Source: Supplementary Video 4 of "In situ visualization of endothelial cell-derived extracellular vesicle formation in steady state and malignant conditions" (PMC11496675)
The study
The authors use two-photon intravital microscopy of the skull (calvarium) bone marrow in living, anaesthetised mice to study how the endothelial cells that line blood vessels behave over time, in healthy mice and in mice with blood cancer, and whether they release large membrane-bound particles.

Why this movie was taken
It is one of several time-lapses of Flk1-GFP reporter mice without leukaemia. GFP is driven by vegfr2 (Flk1), is mainly cytoplasmic and marks endothelial cells (green). Grey is the second harmonic signal from bone collagen; it is visible in the first frame but not in the last. Single panel, shown as a 3D rendering of a z stack (5 µm steps stated for the tiled time-lapses); the view and zoom differ between the start and end. Stacks were taken every 2-3 min. The printed clock runs from 0:00 to 124:40, read as min:s. Scale bar 50 µm in the first frame, 30 µm in the last.

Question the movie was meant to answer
What do the GFP-labelled endothelial cells do over about two hours in a live mouse, and does any green material change shape, position or attachment?

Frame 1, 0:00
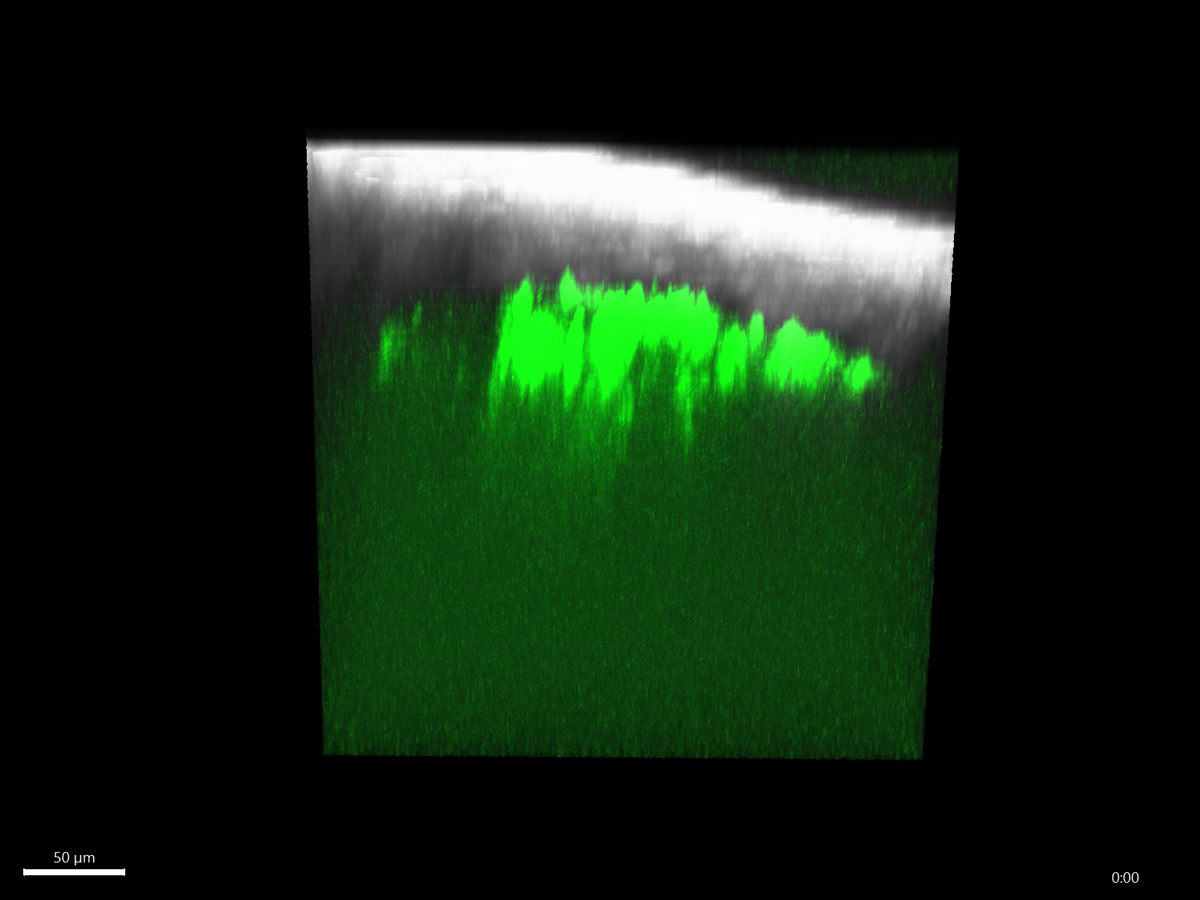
The endothelial cells here line the marrow vessels of a living mouse's skull, seen from the side with the bone uppermost. In calvarial marrow, thin, fenestrated sinusoidal endothelium lies just beneath the bone. It carries slow blood flow, lets blood cells pass between marrow and circulation, and supports blood-forming cells with factors such as CXCL12 and stem cell factor. VEGF signalling through VEGFR2 sustains these cells, so the Flk1 promoter marks them with GFP; because the GFP is mainly cytoplasmic, it fills cell bodies, processes and any sizeable piece of cytoplasm that breaks away.

At time zero the collagen of the bone forms an intact roof, and the endothelium lies directly under its inner face, following its slope for roughly 200 µm. Most GFP belongs to broad, apparently continuous masses, probably vessel walls seen edge-on, with smaller separate-looking patches beside them. The vertical spikes and tails are largely axial blur, so they cannot be read as sprouts, and the fading signal below probably reflects lost light rather than absent vessels.

No leukaemia is present, so the coming two hours test whether healthy endothelium stays put, remodels or sheds large membrane-bound particles. One frame cannot show whether the small patches are attached.

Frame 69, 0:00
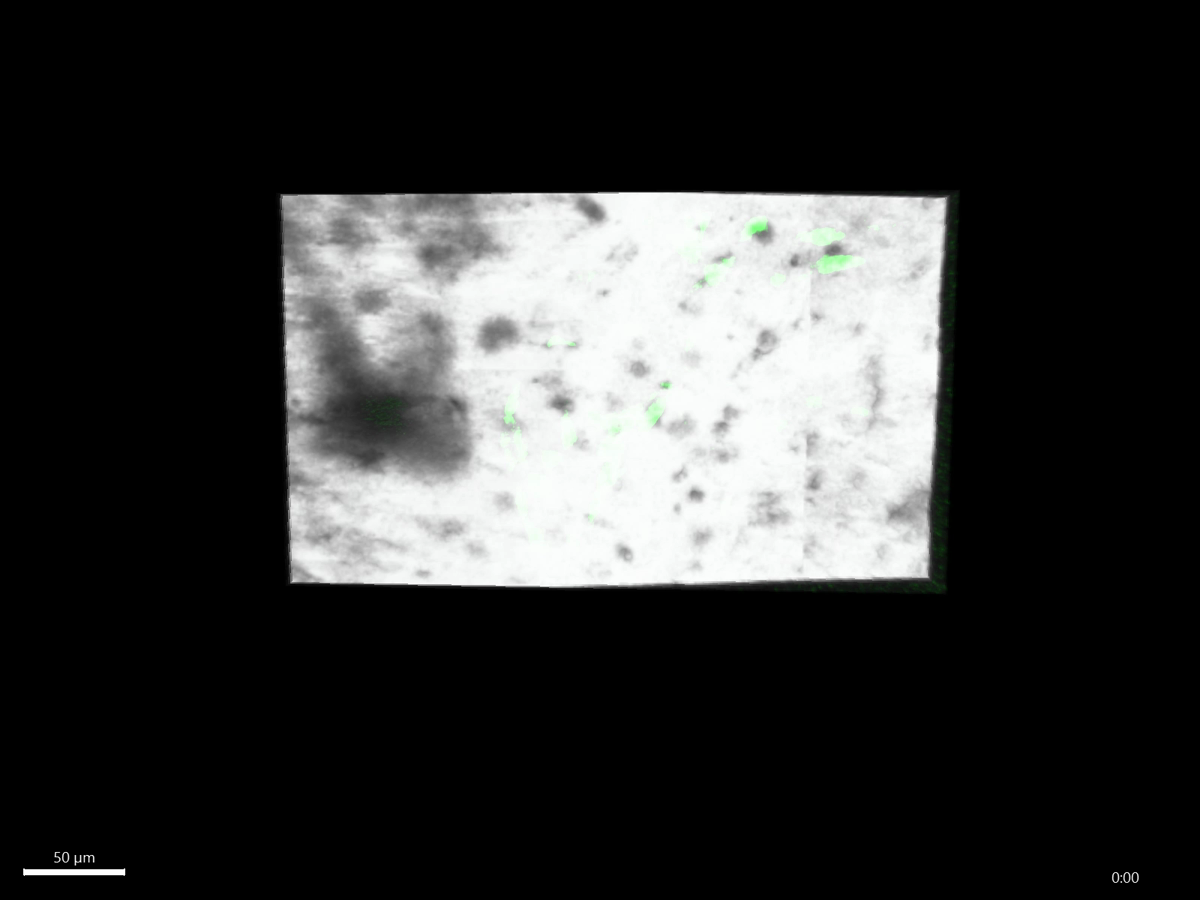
No biological time has passed: the clock still reads 0:00 and only the viewpoint has turned, from the side to above the bone. The GFP patches that come and go are therefore the same endothelium, glimpsed through or masked by bone, not cells moving or shedding.

The tilted view corrects my earlier note: much of the apparently continuous endothelial mass separates into several clumps and strands lying at different distances across the field, which overlapped when seen edge-on. They could still be joined by walls too thin or dim to see.

From above, the collagen sheet is dotted with signal-poor gaps, many roughly 6-10 µm across. This size fits lacunae, the spaces that house osteocytes, although no osteocyte marker confirms it. The much larger gap, about 80 µm wide, is probably a marrow recess or vascular canal, but shadowing is possible; no bright endothelium shows within it. Whether any GFP-filled piece is detached remains open.

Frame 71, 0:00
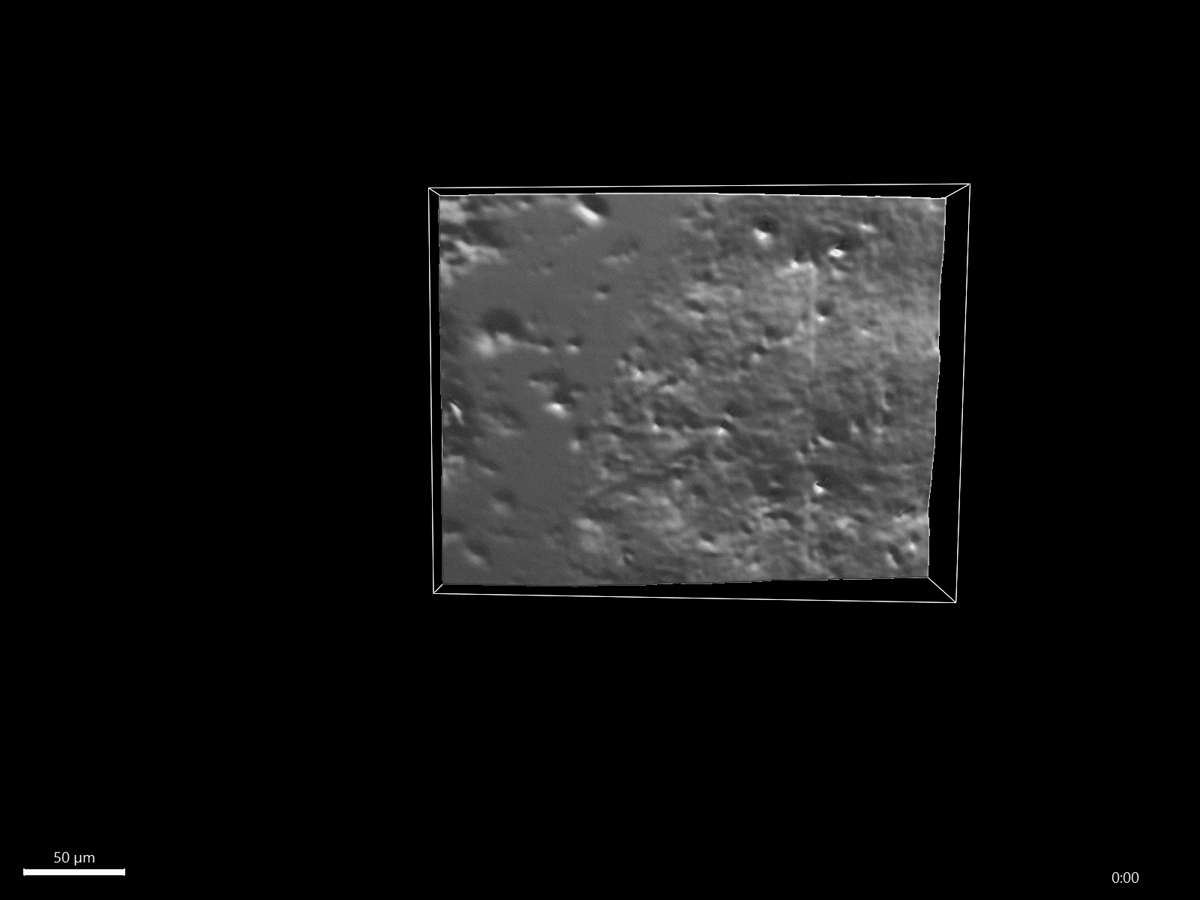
The endothelium has had no time to act, since the clock still reads 0:00. The bone is now drawn as an opaque shaded surface that hides all GFP, so the loss of endothelial signal is neither cell death nor shedding. About 75 µm of the field has also been cropped away, along with most of the large gap, so its identity stays unresolved.

The bone's relief does refine the earlier reading. Many signal-poor gaps reappear as pits at the same places, which supports real cavities in the collagen rather than shading. Small pits still fit osteocyte lacunae, but one roughly 20 µm wide is too large for a single lacuna and is more likely a vascular channel or marrow recess. The smooth area is probably bone cut flat by the edge of the imaged volume, not a different bone type. Two of the brightest endothelial patches lay right beside pits, so those cells may have been glimpsed through thin or open bone; whether they line channels there is a guess.

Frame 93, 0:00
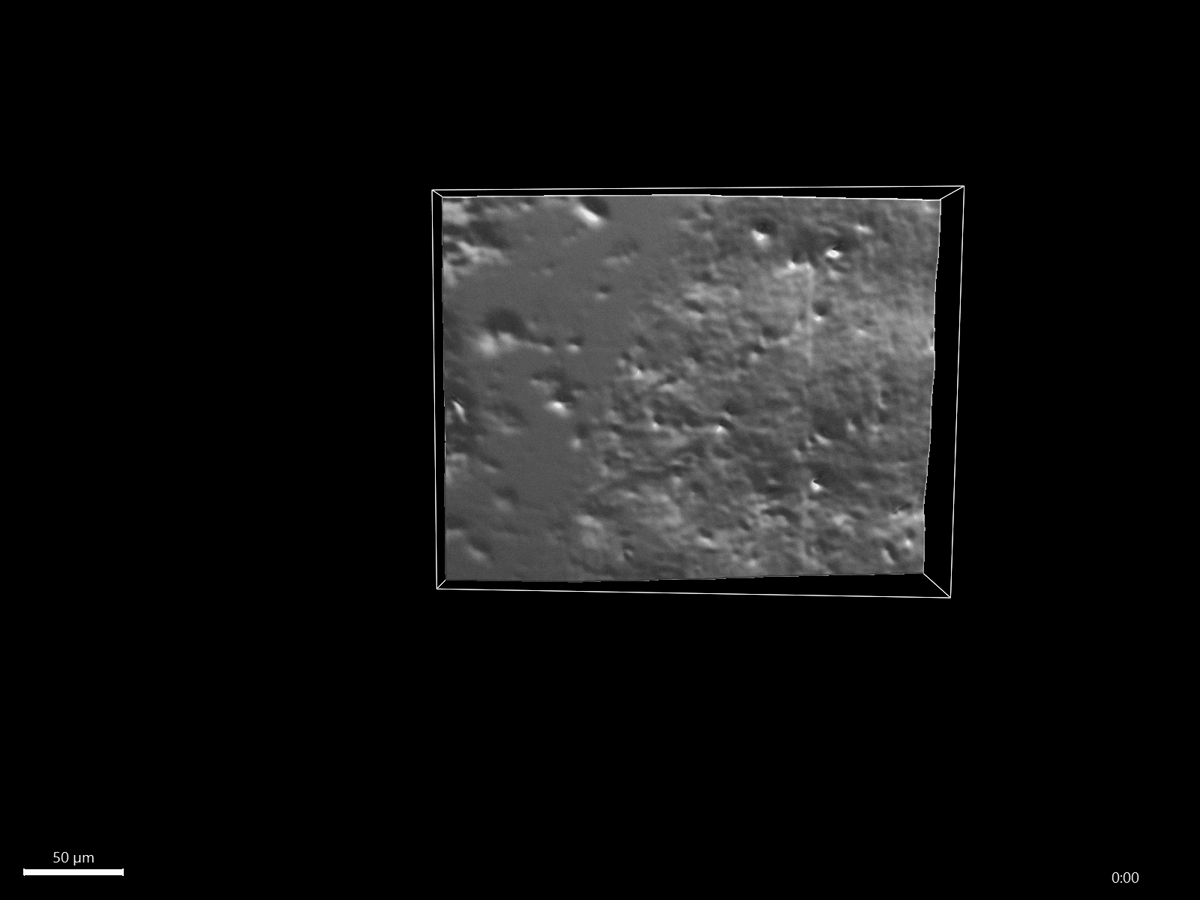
The marrow endothelium and bone did nothing in this interval: the clock is still at 0:00, and the opaque collagen surface still hides all GFP while the view shifts slightly. Every pit keeps its place relative to its neighbours, including the larger one I took for a vascular channel or recess. Because this is the same time point redrawn, that constancy says nothing about how stable living bone is, and it neither strengthens nor weakens the lacuna and channel readings.

One caution concerns the thin, straight ridge in the rougher bone. It runs parallel to the edge of the imaged volume, so it is more likely a seam between image tiles than a suture or vascular groove.

Whether endothelial cells lie beneath these openings, and whether any of their GFP-filled pieces are detached, cannot be judged until the bone is removed from view and time starts to run.

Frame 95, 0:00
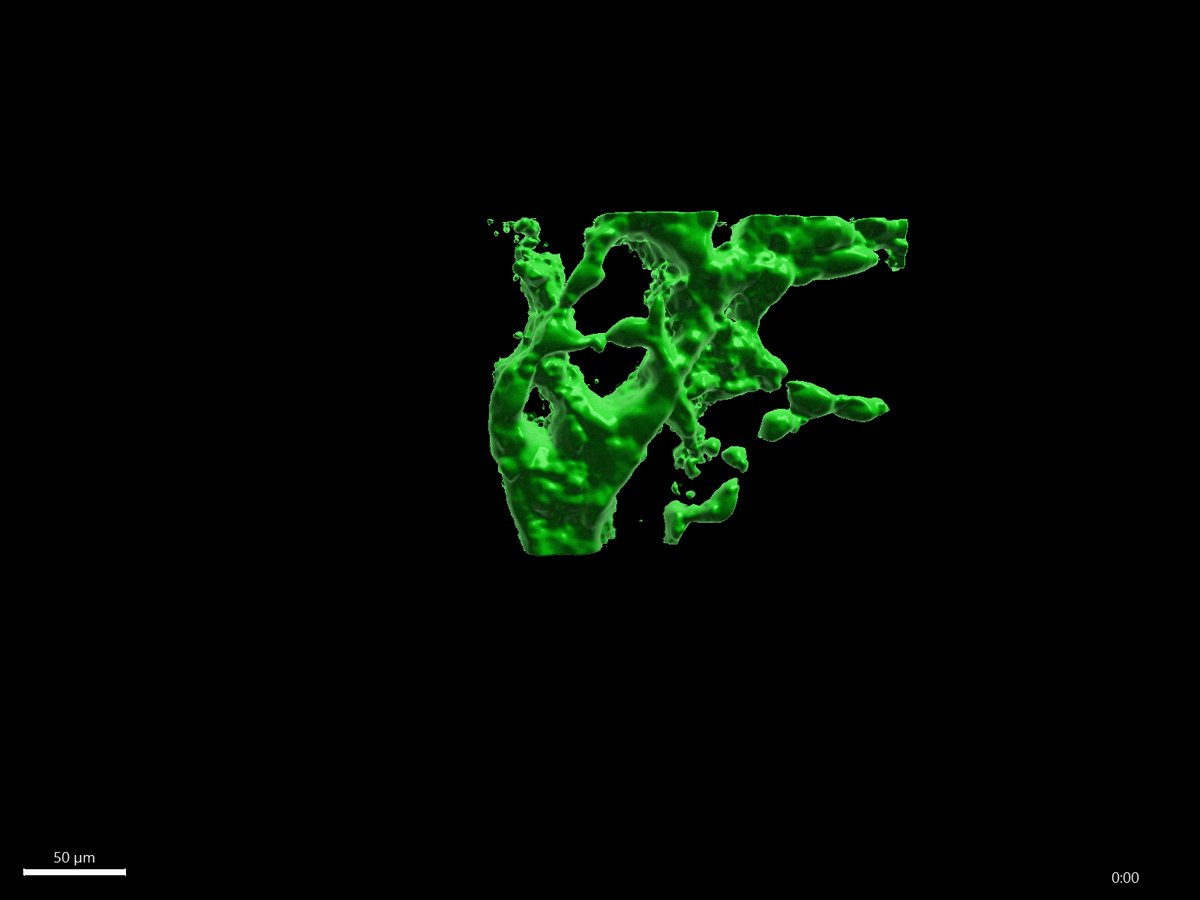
The endothelial cells form a branching, looped network, as expected of marrow sinusoids, and they are seen here before any time has passed. With the bone removed and GFP drawn as a surface, trunks roughly 40-60 µm wide join around openings that probably hold unlabelled blood-forming tissue. This corrects my earlier emphasis on separate clumps: most of the labelled endothelium is connected, and its flat ends are where the imaged volume cuts through vessels.

Slender bridges, about 10 µm thick with swellings, span the openings. The swellings could be endothelial cell bodies and the necks thin processes, or these could be narrow capillaries; the surface hides any lumen. One bridge narrows almost to a break where two tapered ends meet.

Several pieces already look separate beside the network, from a compact one about 12 µm across to elongated ones 35-60 µm long. A brightness cutoff can erase thin connections, so they are candidates to follow, not evidence of shedding.

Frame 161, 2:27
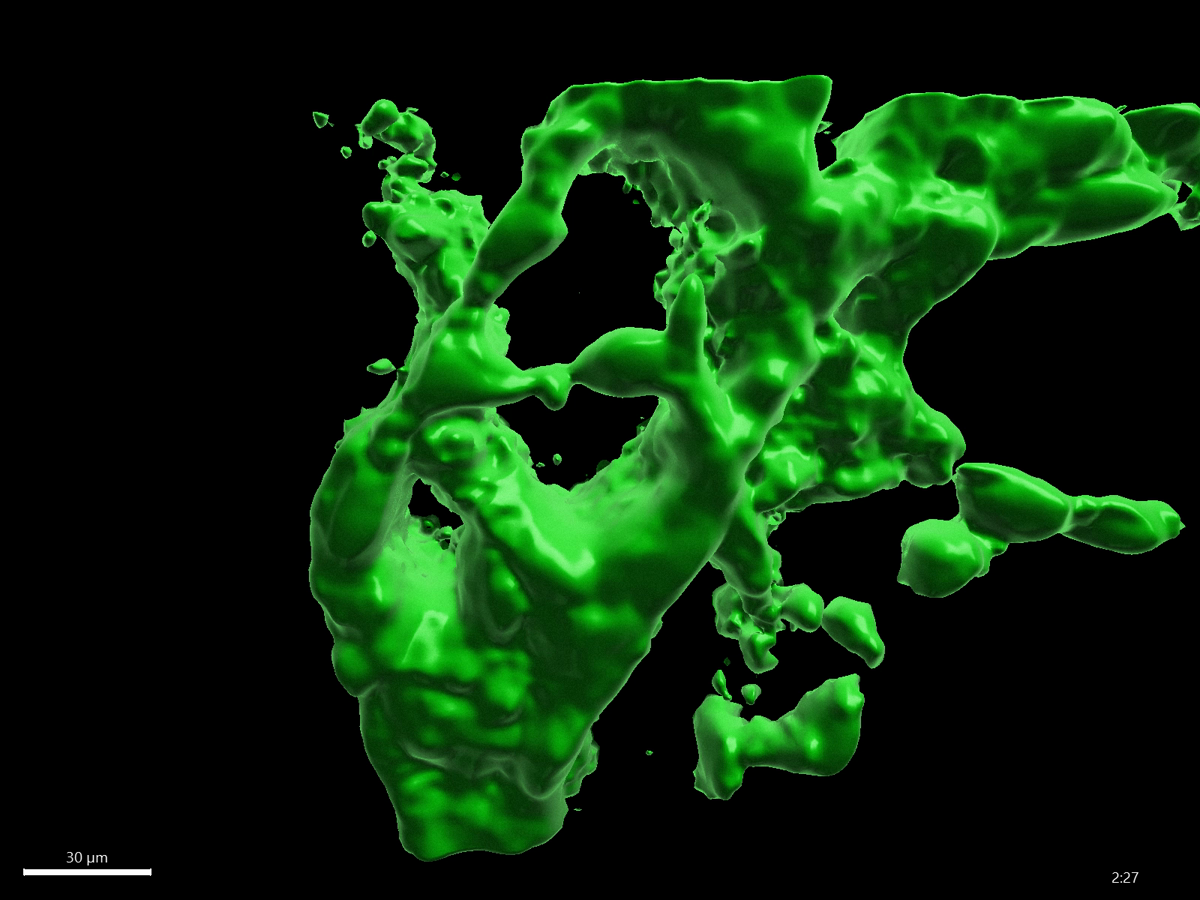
The endothelium has not been imaged anew here: the clock reaches 2:27, but every surface detail repeats the first stack, enlarged because the view has moved closer. The unchanged trunks, loops, bridge and separate-looking pieces therefore say nothing yet about stability. Loose bodies in flowing blood would normally be gone within seconds, and a crawling leukocyte would often move several micrometres a minute, so only a second stack can test whether these pieces are held in place.

The closer view does suggest how they could be held. The compact piece almost touches the knobbly tip of an endothelial process, the elongated chain begins next to a trunk's pointed corner, and a small oval beside the trunk at the large loop almost meets a pointed spur of its wall. Paired points like these would be expected where cytoplasm thins below the surface cutoff, although pieces resting in tissue could look the same. The nearly broken bridge likewise has two tapered ends meeting at a very thin neck. Shedding is not seen, because no interval has yet been observed.

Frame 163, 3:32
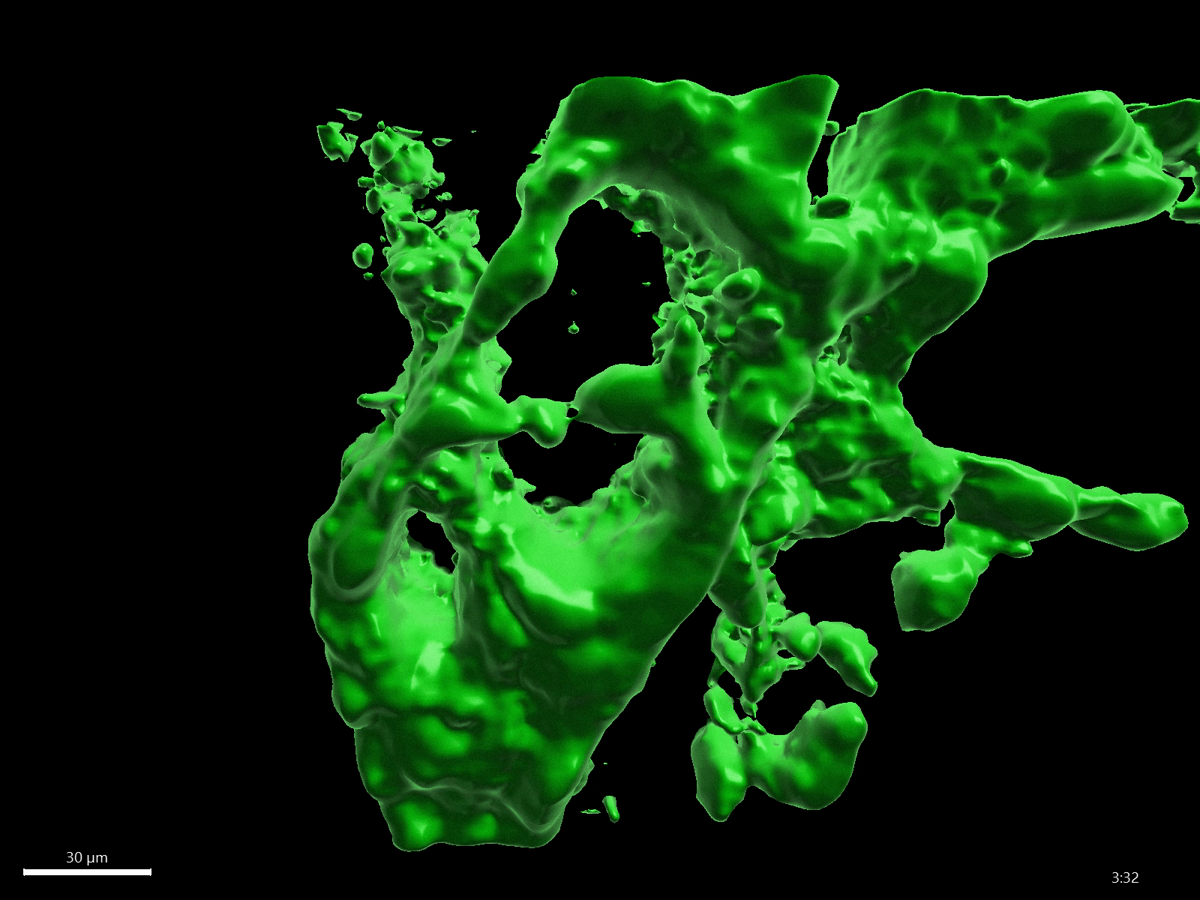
The endothelial network keeps its architecture in the first new image stack, and several pieces I listed as possibly detached now look attached. The elongated chain runs straight into the trunk's pointed corner, fine strands link the curved piece to the knobbly process above it, with the compact piece also touching that cluster, and the small oval beside the large loop has become the tip of a short side process on the wall. So many gaps closing in a single stack are better explained by thin cytoplasm rising above the surface cutoff than by cells growing across all of them; fast extension remains possible. This weakens the case for those pieces as free particles.

Much of the tissue, including the bridge, the finger-like process and a small opening, has shifted together by roughly 5-8 µm, which suggests drift of the living marrow rather than migration. The rounded end of the chain also lies farther from its neighbour on a narrower neck, but it is still joined. The bridge neck now encloses a tiny hole without breaking. New specks near the network are too brief and small to call shedding.

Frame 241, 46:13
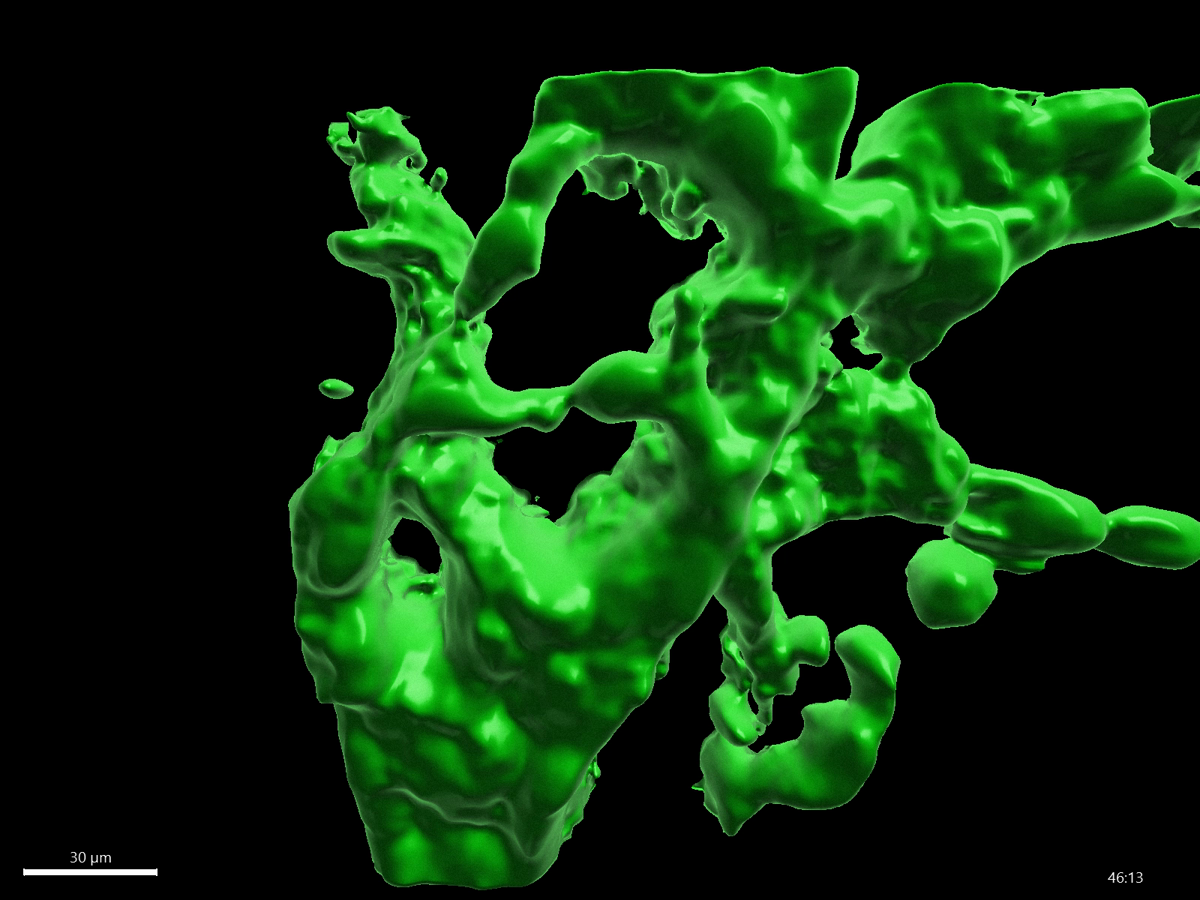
The endothelium keeps its trunks and loops but remodels at its edges over these 43 minutes. The clearest candidate for release is the short side process on the trunk beside the large loop. It becomes a smooth oval, roughly 8 by 5 µm, several micrometres off the wall by about 26 minutes; a spur nearly or fully reaches it again at 34-36 minutes, and then it stands apart. Because this piece also looked separate in the first stack, a thin tether probably comes and goes; a neighbouring cell is also possible.

The bridge is open, by about 2-3 µm, from 5:44 to 11:12 and again at 14:29-16:41, then joined from 17:13. Such quick rejoining fits a neck hovering near the detection cutoff better than repeated rupture and fusion.

The chain's lumpy end rounds into a sphere about 20 µm across, as cytoplasm does when cortical tension outweighs adhesion. It still touches, or nearly touches, its neighbour. By about 17 minutes the upper fragment near the knobbly process joins the lower curved piece, forming a lasting hook that ends apart from that process. A gap opening between two trunks could be real wall thinning or dimming.

